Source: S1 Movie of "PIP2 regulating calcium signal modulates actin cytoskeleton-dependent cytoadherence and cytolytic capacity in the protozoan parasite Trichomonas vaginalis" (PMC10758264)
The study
The authors investigate the membrane lipid PIP2, the kinase TvPI4P5K that makes it, calcium, iron and the actin cytoskeleton in T. vaginalis, a single-celled parasite of the human urogenital tract. They compare isolates that differ in how well they adhere.

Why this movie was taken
It is part of the basic description of how an adherent isolate, TH17, behaves on a solid surface. Trophozoites in the free flagellate form were placed on a glass slide at 37°C and filmed by time-lapse light microscopy. No drug, transgene or fluorescent marker is mentioned for this movie, so the blue-violet and yellow-green tints are probably optical and not a label. Single panel. The caption gives one frame every 30 s for 30 min; the file holds more distinct frames than that implies, so the playback spacing is unsure. A clock in seconds is printed at lower left in the first frame but is absent from the last. No scale bar is visible in these two frames. The logo at upper left is from video-editing software.

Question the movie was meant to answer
What do the trophozoites do over time in contact with glass, in shape, position and movement, and do all cells behave alike?

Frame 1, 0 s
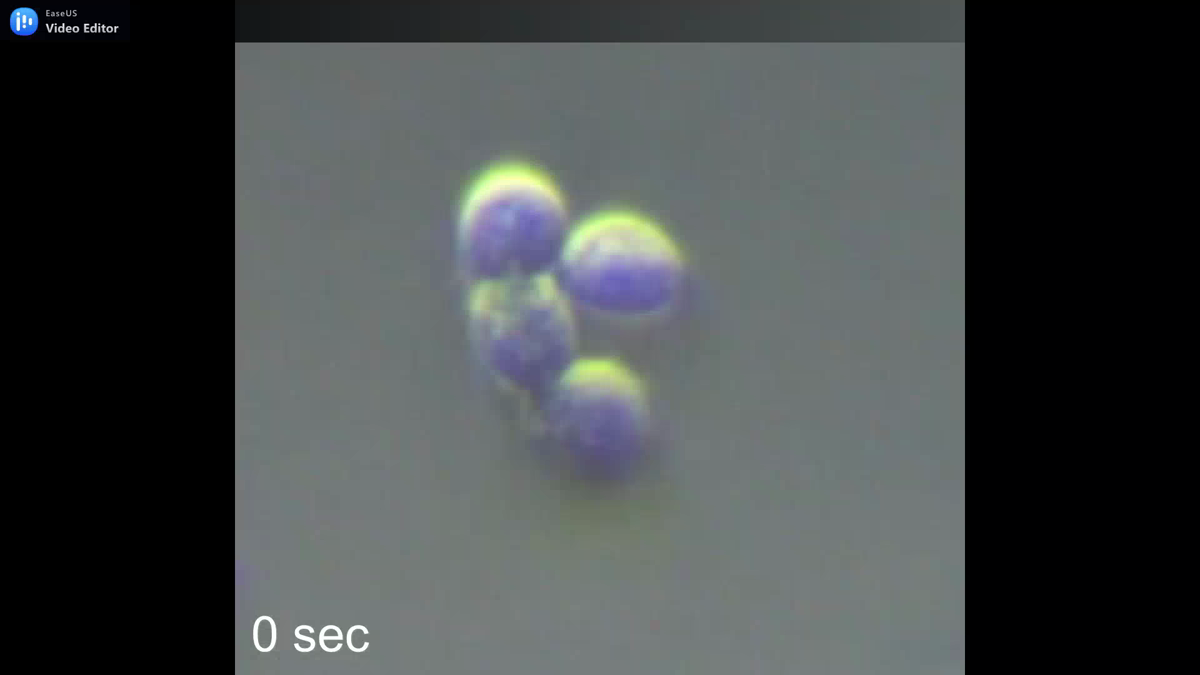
Trichomonas vaginalis is a single-celled parasite that swims with four free anterior flagella and a fifth running back along an undulating membrane, while a microtubule rod, the axostyle, stiffens the cell from front to back. In other work, adherent isolates that touch host cells or a solid surface reorganise their cortical actin, flatten into an amoeboid form and crawl. PIP2 made by TvPI4P5K, together with calcium signalling, is a plausible link between contact and actin assembly. This movie can show only the behaviour: whether TH17 trophozoites change shape on glass, how fast, and whether they do so together.

For now, all four trophozoites keep the compact, rounded-to-ovoid body of the free flagellate form. None has a clear broad, thin lamella, so little actin-driven spreading has begun, and one frame cannot tell whether they are firmly attached or merely settled. They already touch in a small cluster, through either adhesion or chance settling. The second cell down the chain looks more granular, with a faint, thin extension near its lower end that could be the axostyle tip, a flagellum or an early protrusion. The bright caps all face the same way, so they reflect the optics rather than cell polarity.

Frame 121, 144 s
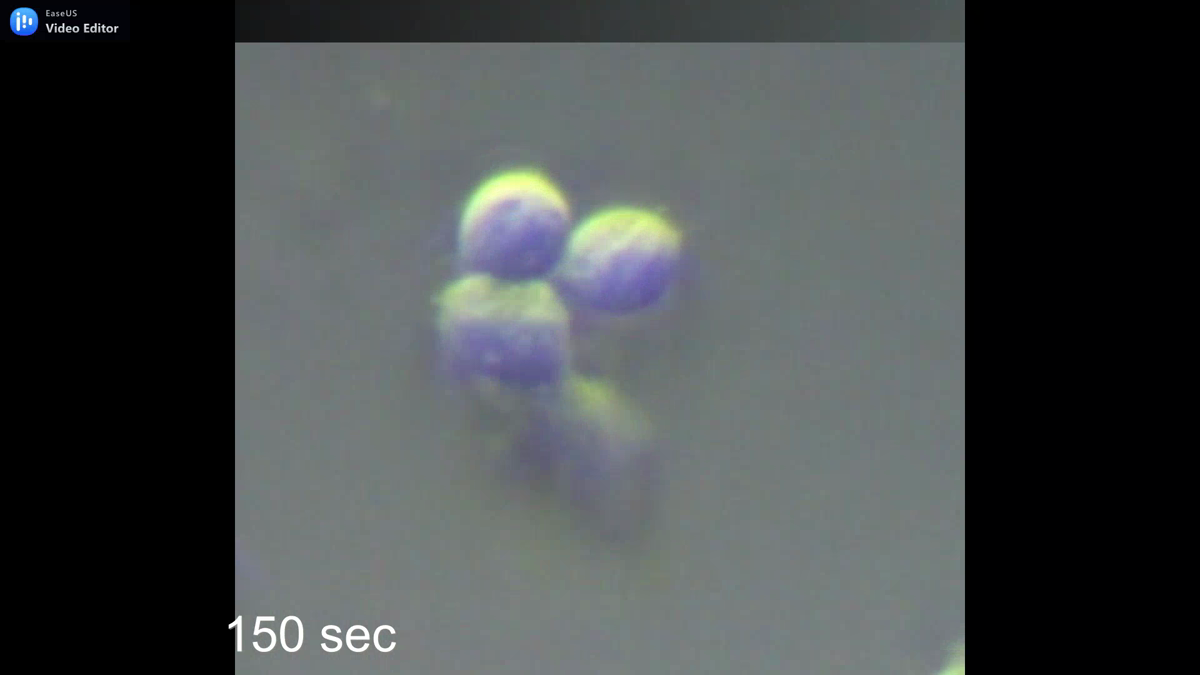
The lowest trophozoite is probably the first to change from the free flagellate form to an amoeboid one. By 30 s on the clock its rounded body has narrowed and become irregular, and by 90 s it is a long, pale, uneven shape. A thinner cell refracts less light, so the lost contrast fits flattening onto glass; defocus may add to it. Its outline keeps changing, with a lobe beside the second cell that later recedes, which favours active protrusion over lysis. Cortical actin assembly is the likely driver, though it is not seen here. The faint extension noted at 0 s may belong to this cell's early margin.

The second cell broadens mostly within the first 30 s and moulds against its upper neighbour, but stays thick, so it has deformed or turned rather than clearly spread. The upper two remain compact and barely move. Cells in the same cluster therefore respond at different times, perhaps because their contact with glass differs.

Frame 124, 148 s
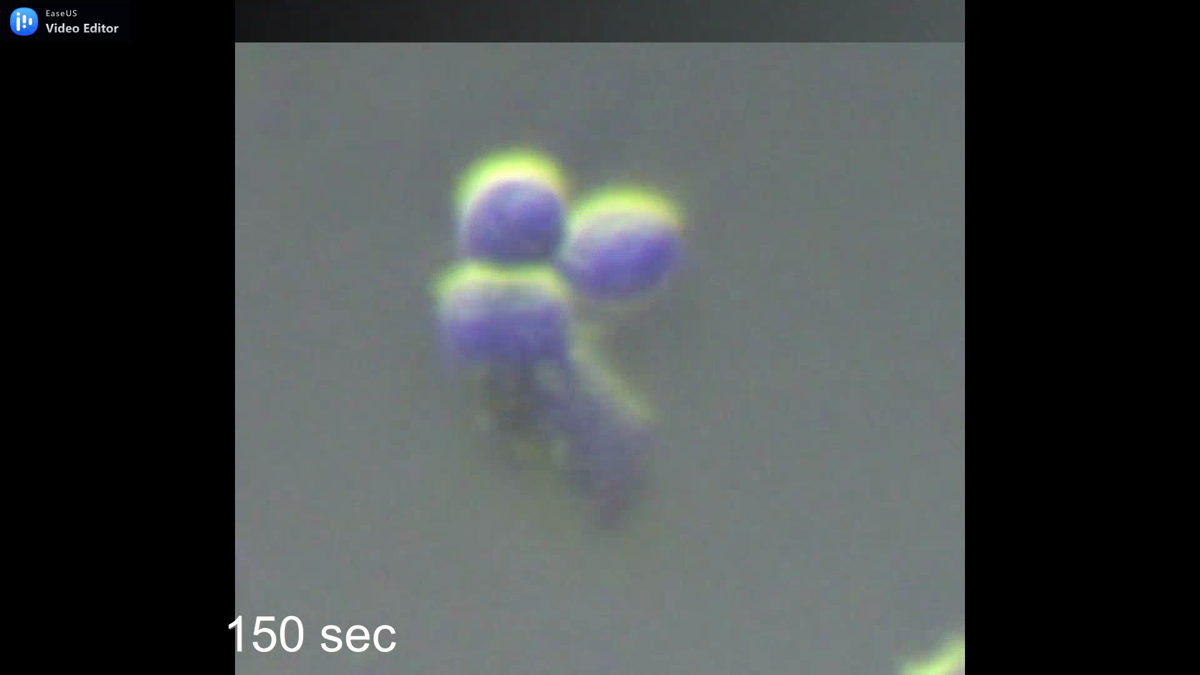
The lowest trophozoite now looks more convincingly flattened. Refocusing gives it a definite edge while the upper cells lose their granular detail, so its thin body probably lies in a different plane from their bulk, perhaps against the glass. This means the earlier pallor and blur owed more to defocus than the last note allowed, but the cell stays long, low in contrast and irregular even when sharper. Its near end now reaches further up beside the second cell, and mottled thin material lies beneath that cell. This could be an actin-driven lobe, or a margin already there and only now in focus; the mottled material could belong to either cell.

The other three trophozoites keep their thickness and contacts. The cluster shifts together with the cell at the field's edge, so this is drift of the view and not crawling. The printed clock still reads 150 s, so no protrusion rate can be drawn from this step.

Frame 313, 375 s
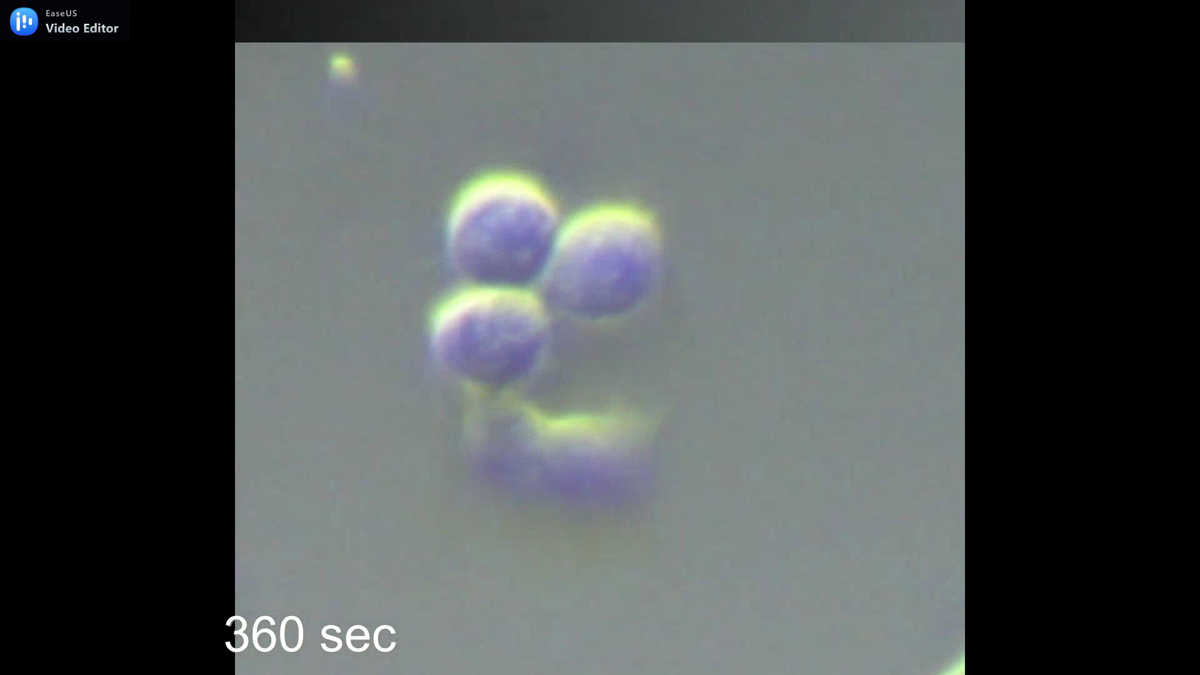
The lowest trophozoite has reorganised its whole outline and partly separated from its neighbour, which strengthens the case for an active amoeboid form. By 180 s on the clock, the mottled material beneath the second cell resolves into a thin curved margin around a rounded hollow. The hollow is darker than the open glass and is shaded the opposite way to the raised cell bodies, so it is more likely a gap or a fluid-filled pocket enclosed by thin arms than a lamella spread across it. It persists to about 270 s and is mostly gone by 300 s, as the arms close up or withdraw. The lobe beside the second cell then withdraws, and by 330 s the body lies crosswise with a concave edge, joined to that cell by thin strands. A concave edge between held points suggests cortical tension, probably actomyosin, pulling against adhesions; the strands could be retraction fibres or flagella.

As the lobe withdraws, the second trophozoite tilts, then becomes a compact ovoid by 360 s. Its earlier broadening was therefore reversible, perhaps partly imposed by its neighbour's pull, and not the start of stable spreading. The upper two stay compact and touching, so the responses remain unsynchronised.

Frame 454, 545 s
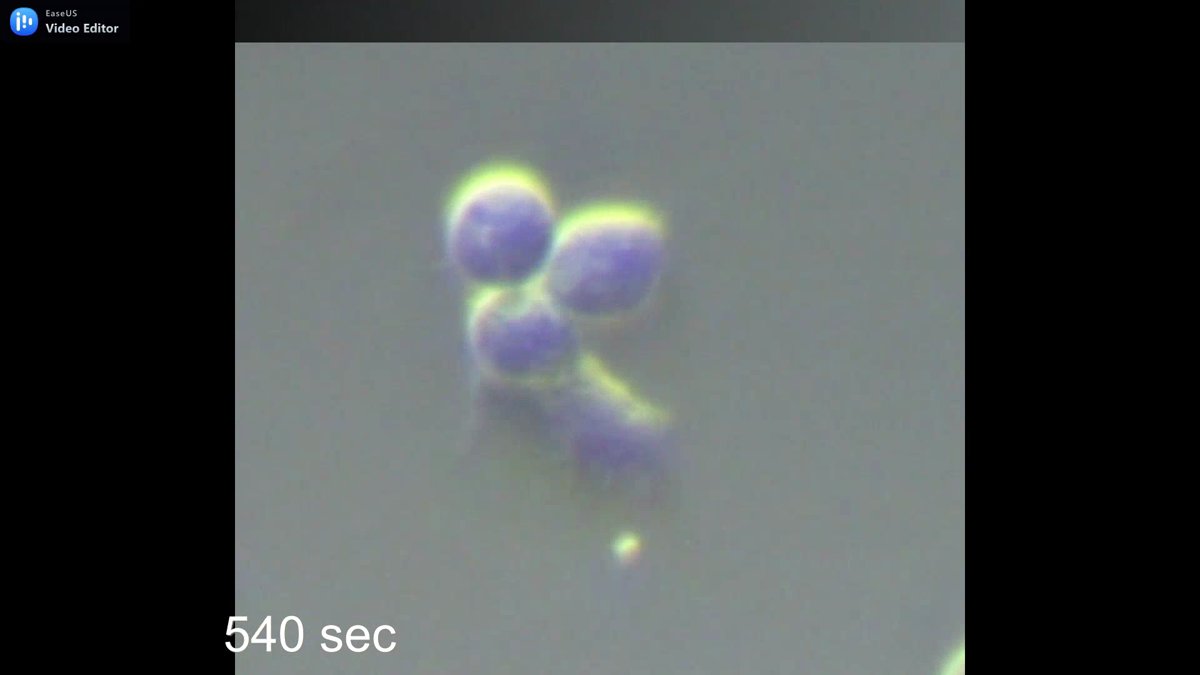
The second and lowest trophozoites keep remodelling against each other, mostly in a quick burst while the clock reads 390 s. The second cell slips into the notch between the upper two, touching both, and its outline shrinks. It shifts by nearly half a cell width within about 10 s of movie time, so sudden release of a held contact, or turning on end, explains this better than slow crawling. It may also have moved some cytoplasm into the pale lobe below it, though that lobe could still be the lowest cell's trailing arm. From 420 s the lobe narrows, and by 450 s it is a slim process that persists, suggesting retraction around a held point; an axostyle tip or flagellum would look similar.

The lowest cell swings from crosswise to oblique. Around 420 s it contracts into a squared block that keeps little more than one corner near the second cell, then reaches back and lengthens beside it, without crawling away. A narrow remaining adhesion may tether it while its cortex contracts and re-extends.

From 450 s the second cell has a pale rim around a granular centre; by 540 s it is broader, with thin material beneath it. Its compact shape at 360 s was therefore brief, and it may now be starting to spread. The upper two stay compact.

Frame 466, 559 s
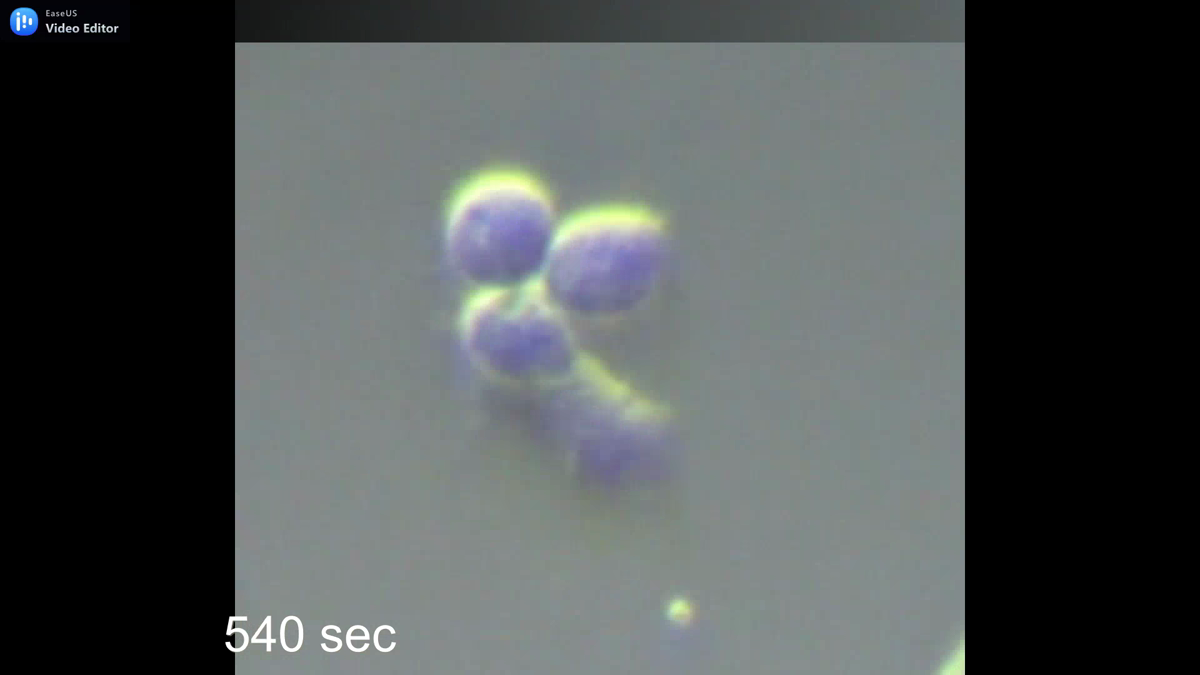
The second trophozoite keeps the pale, granule-poor zone it already had where it meets the upper two, and the cluster as a whole holds together. A notch in the granular body facing that zone deepens slightly and a strand-like bridge becomes easier to see within it. Actin-rich cortex that excludes granules such as hydrogenosomes could produce this, under tension from adhesions on both sides, but the view was strongly refocused in between and refraction between rounded cells could add to the paleness. The zone is local and does not widen all round, so spreading around the whole cell gains no support.

The lowest cell keeps its oblique, low-contrast form and its attachment to the second cell. Its far end looks slightly lower, a difference that refocusing could explain. A loose particle nearby travels about three-quarters of a cell width while the trophozoites stay put; this is only a weak hint of anchorage, because larger settled cells would also move less. The upper two remain compact. The clock still reads 540 s, so no rate can be given.

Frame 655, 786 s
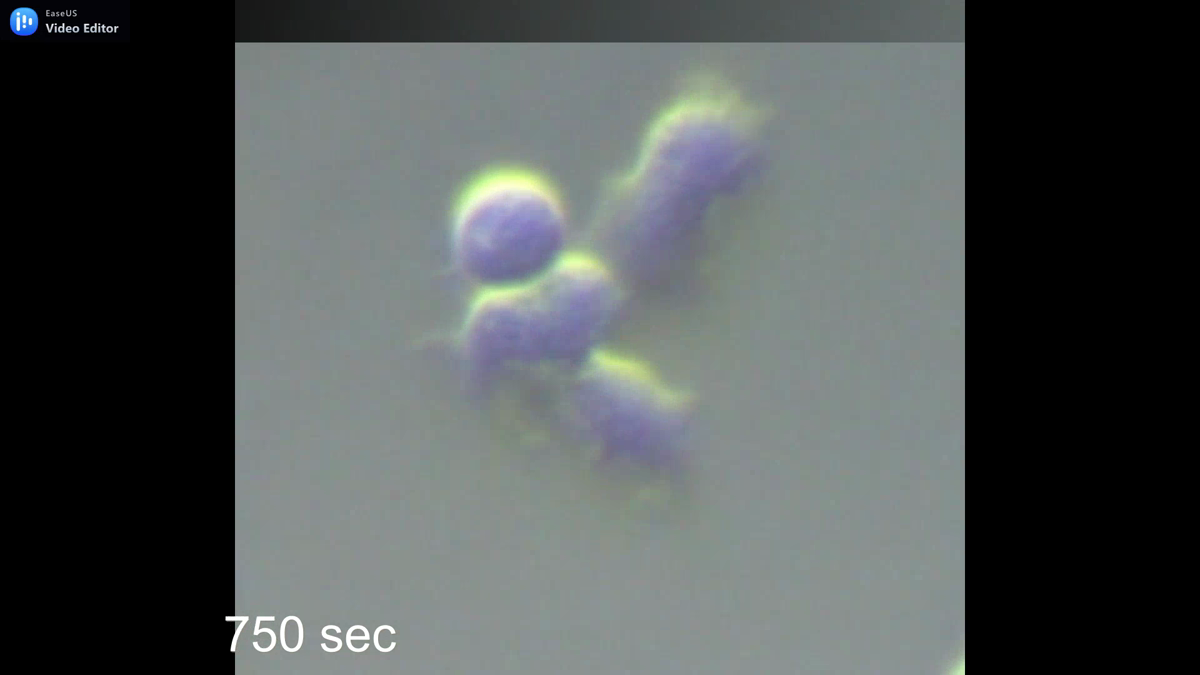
The upper-right trophozoite now breaks from its long compact phase and becomes amoeboid, minutes after the lowest one. Its first attempt does not hold: it tilts from about 570 s on the clock, tapers at its outer corner by 600 s and is clearly longer by 630 s, then partly pulls back by 660 s into an angular body with wispy strands, perhaps retraction fibres or flagella, beyond that corner. It then nearly doubles in length by 690 s, its front advancing roughly three-quarters of a cell diameter in about half a minute along the line of those strands, as a club with a broad front and narrow rear. A burst this directional suggests actin-driven protrusion with cytoplasm flowing forward, perhaps reusing adhesions left by the first attempt. By 750 s the front is frayed and the neck thicker, but the front has not advanced further, so this is extension rather than sustained crawling.

The second cell extends into the space this opens. Its pale zone enlarges, then fills with granules, making a two-lobed body against the round upper-left cell, so that zone was probably a granule-poor leading protrusion. The lowest cell shortens, losing the mottled thin material it had beneath the second cell, but stays attached. The upper-left cell remains compact, so the cells still do not respond together.

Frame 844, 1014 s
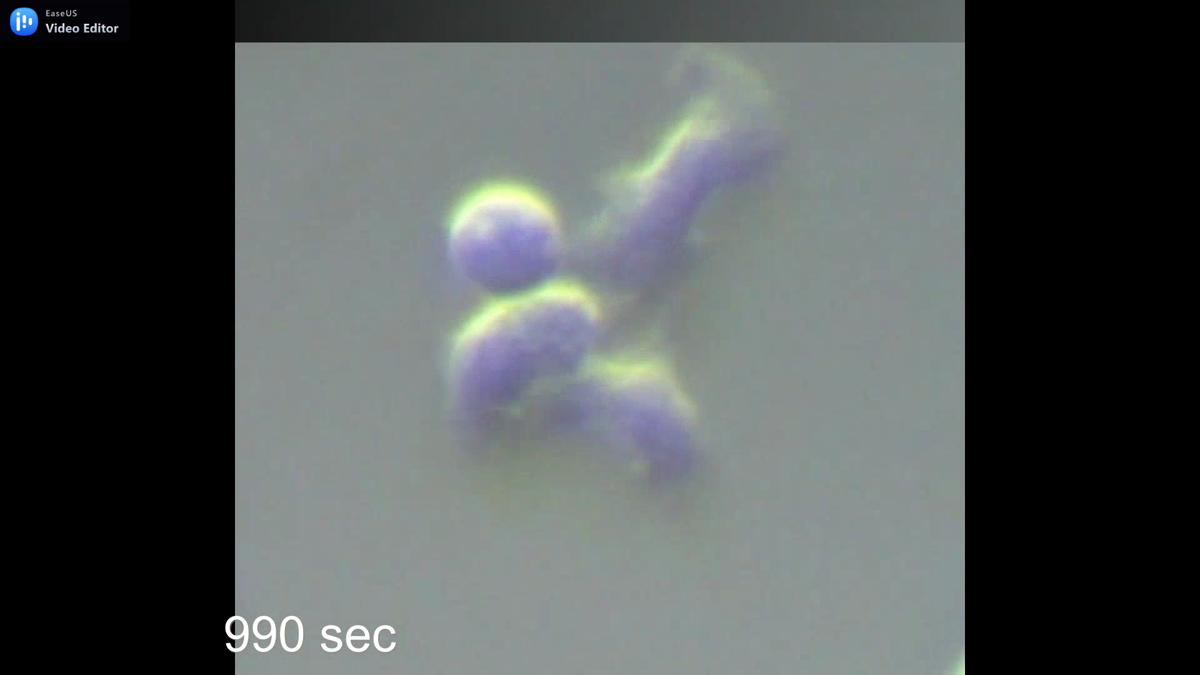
The upper-right trophozoite cycles between contraction and re-extension along one axis. Between 810 and 840 s on the clock its thick body pulls back toward the cluster, leaving thin, pale material at the outer site. It extends into that material by 870 s, shortens again by 900 s, and by 990 s is long and slender, with a thin curved margin at the front and an irregular flap near the rear. The outer site probably stays adherent while actomyosin contraction moves the cytoplasm back, and actin assembly then rebuilds the lamella. The cell spreads and probes but makes little net advance.

The second cell's inner lobe withdraws mainly between 840 and 870 s, leaving a bean-shaped body, so the lobe I called a leading protrusion was transient. At the same step, the lowest cell raises a pale peak toward the upper-right cell, and by 990 s it arches, with an arm reaching beneath the second cell. The upper-left cell stays round, so touching active neighbours is not enough to trigger the change within this time.

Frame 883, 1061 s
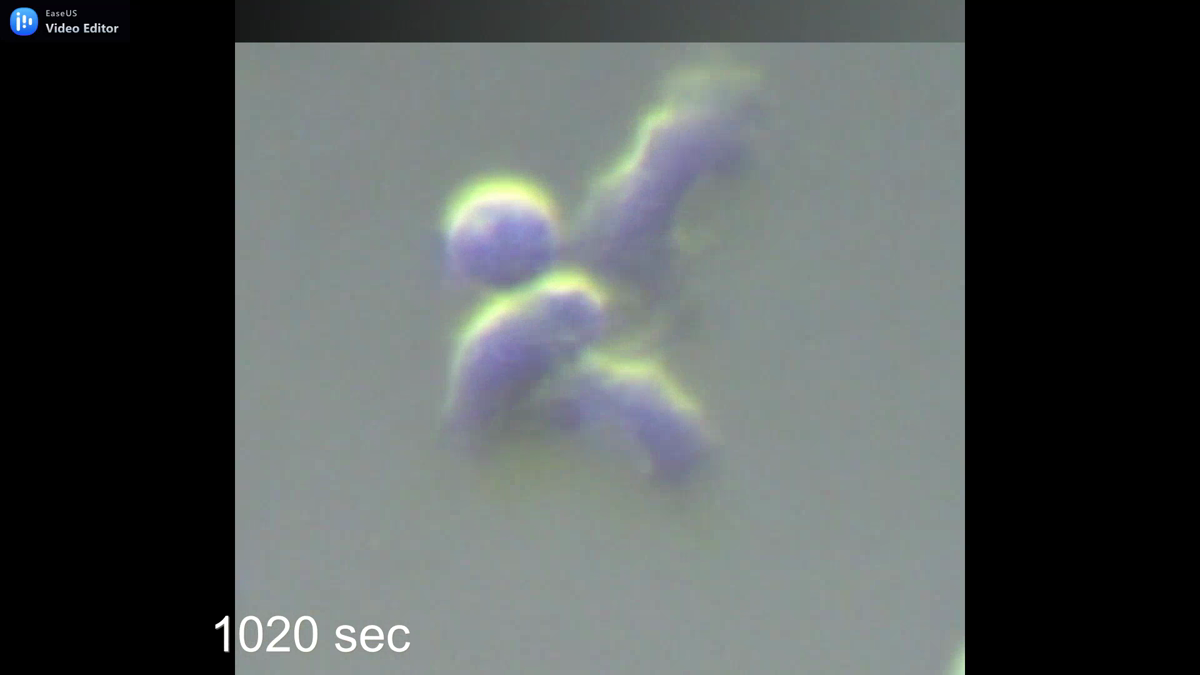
The upper-right trophozoite keeps its outer and inner ends in place while it redistributes its contents between them. Its granular front draws back slightly, the thin curved margin ahead loses definition, and the body broadens toward the cluster as the irregular flap near its rear smooths out. This fits a partial contraction with the outer site still held, weaker than the pullback at 840 s on the clock. Softer focus could account for some of the fading, so I cannot say the lamella has disassembled.

The second cell stretches from a bean into a longer, slimmer curved body. The lowest cell lowers its peak and straightens, and a small granular knob is left beside the second cell, joined by a paler stretch. Its arch was therefore brief, probably a cycle of cortical protrusion and relaxation between persistent contacts. No cell crawls away, and the upper-left cell stays round, so the difference in response persists at 1020 s on the clock.

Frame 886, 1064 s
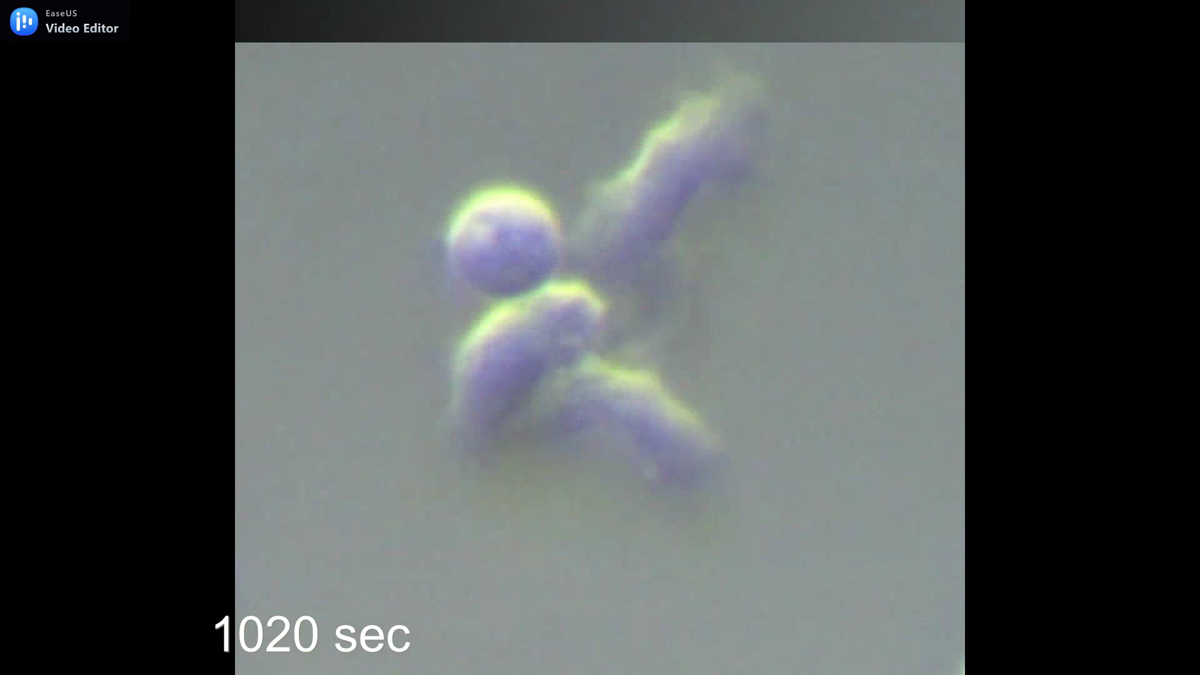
The upper-right trophozoite probably keeps the form it had just before, because its base near the cluster is as wide as in the previous image. The body looks straighter and the material at its base fainter and paler, but the focus and the position of the view jump between the two images, so this is weak evidence that cytoplasm moved outward. Both ends stay in place, consistent with lasting contacts.

The lowest trophozoite looks slightly longer, and the knob beside the second cell now appears continuous with its body. The knob is therefore probably an arm of this cell whose thin connection has come into focus or refilled, not a separate fragment. The second cell keeps its curved form and contacts.

The upper-left cell stays round; its small shift is shared by the cluster, so it is drift. The clock still reads 1020 s, so no rate can be given.

